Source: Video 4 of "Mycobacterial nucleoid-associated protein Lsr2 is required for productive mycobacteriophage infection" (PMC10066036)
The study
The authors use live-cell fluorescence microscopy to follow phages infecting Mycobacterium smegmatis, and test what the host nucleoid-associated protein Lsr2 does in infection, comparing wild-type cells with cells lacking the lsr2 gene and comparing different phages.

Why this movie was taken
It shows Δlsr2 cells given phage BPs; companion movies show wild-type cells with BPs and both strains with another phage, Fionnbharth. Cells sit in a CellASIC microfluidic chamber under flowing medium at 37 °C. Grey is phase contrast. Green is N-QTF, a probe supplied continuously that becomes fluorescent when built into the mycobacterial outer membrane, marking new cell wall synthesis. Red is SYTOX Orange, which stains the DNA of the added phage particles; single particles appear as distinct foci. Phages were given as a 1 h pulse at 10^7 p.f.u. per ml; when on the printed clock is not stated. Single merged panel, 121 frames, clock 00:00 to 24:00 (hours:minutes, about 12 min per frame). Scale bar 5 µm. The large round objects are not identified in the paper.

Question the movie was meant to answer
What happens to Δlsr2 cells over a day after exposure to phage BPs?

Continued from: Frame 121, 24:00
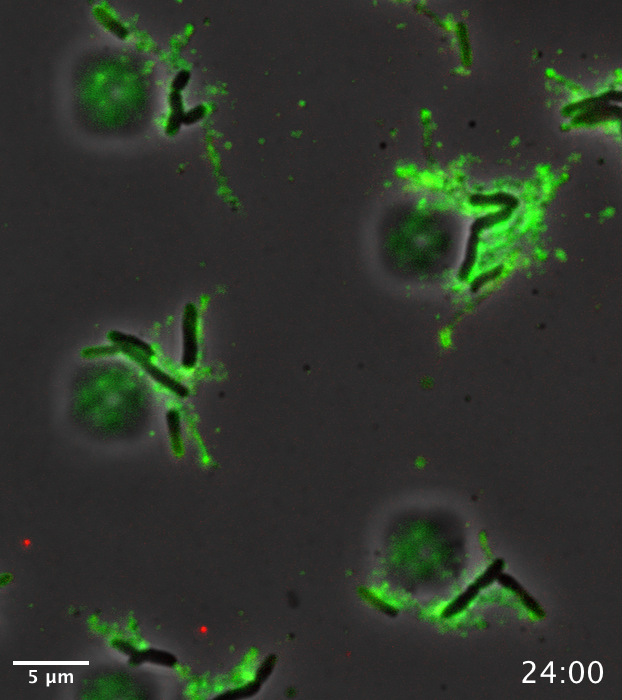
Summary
Mycobacteria build new envelope mainly at their poles, and N-QTF reports that insertion. A phage must bind this envelope, inject DNA, replicate and break the cell open. The Δlsr2 rods grew and divided from the start, with N-QTF capping outer poles by 00:48. BPs adsorbed in numbers between 01:24 and 01:36. Their SYTOX Orange foci held until 02:24 and disappeared by 02:36, probably as the pulse ended. Tips barely moved until about 04:00, then growth and division resumed unevenly, strongest at poles exposed by recent divisions. By 14:36 each chain held more cells than before the phages arrived, and none had lysed. The first cell burst between 16:36 and 16:48. Lysis accelerated from about 18:00, and the collapse peaked around 22:36. At least 45 cells burst in all, each leaving N-QTF-bright debris. At 24:00 a minority remained dark but did not measurably elongate. Successive rounds of infection, begun here or upstream, would probably produce this pattern, but prophage induction could too.

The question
Δlsr2 cells exposed to BPs first survive: they pause, regrow and divide for about 15 hours, then most lyse over the last seven. The movie answers clearly what happens to these cells. Foci at 01:36 show adsorption, 05:36 to 14:36 show growth without lysis, 16:48 shows the first burst, and 19:24 to 24:00 show the collapse. It answers only partly why. No frame shows DNA entry or replication. Death from long chamber culture is unlikely, because in the companion movie Δlsr2 cells given Fionnbharth keep growing to 24:00 and fill the field. Most of the delay is not due to lacking Lsr2: wild-type cells given BPs first burst at about 13:36, also late. Losing Lsr2 may add about three hours, but one field per strain cannot establish that. Complete resistance looks unlikely, provided phage caused the lysis.

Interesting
1. BPs crowd N-QTF-bearing envelope, at roughly ten times the density on old wall (01:36 to 02:24). The receptor may be richer or more exposed in new envelope. I am fairly confident of the pattern, less so of the cause. Counting foci on growth-arrested cells would test it.

2. After the pulse, several outer poles stay stalled while division-born poles grow, once within a single rod (11:36). Heavy adsorption might disable a pole's growth machinery, but one loaded pole recovered, so confidence is low to moderate. Tracking a polar growth protein such as Wag31, with infectious or DNA-free phage and mock pulses, would separate adsorption from stress.

3. Poles slow about 2.5–4 hours before their cells burst, in all nine cells followed closely, and at staggered times from about 13:36 to 18:12. This probably marks the lytic cycle itself; the earliest slowing precedes any burst in view, so those infections came from elsewhere or lay dormant. I am confident of the timing, less so of the cause. Late survivors at 24:00 have also stopped; they may carry slow infections, be lysogens, or be starved or injured. A reporter for phage DNA, plus recovery and PCR of survivors, would distinguish these.

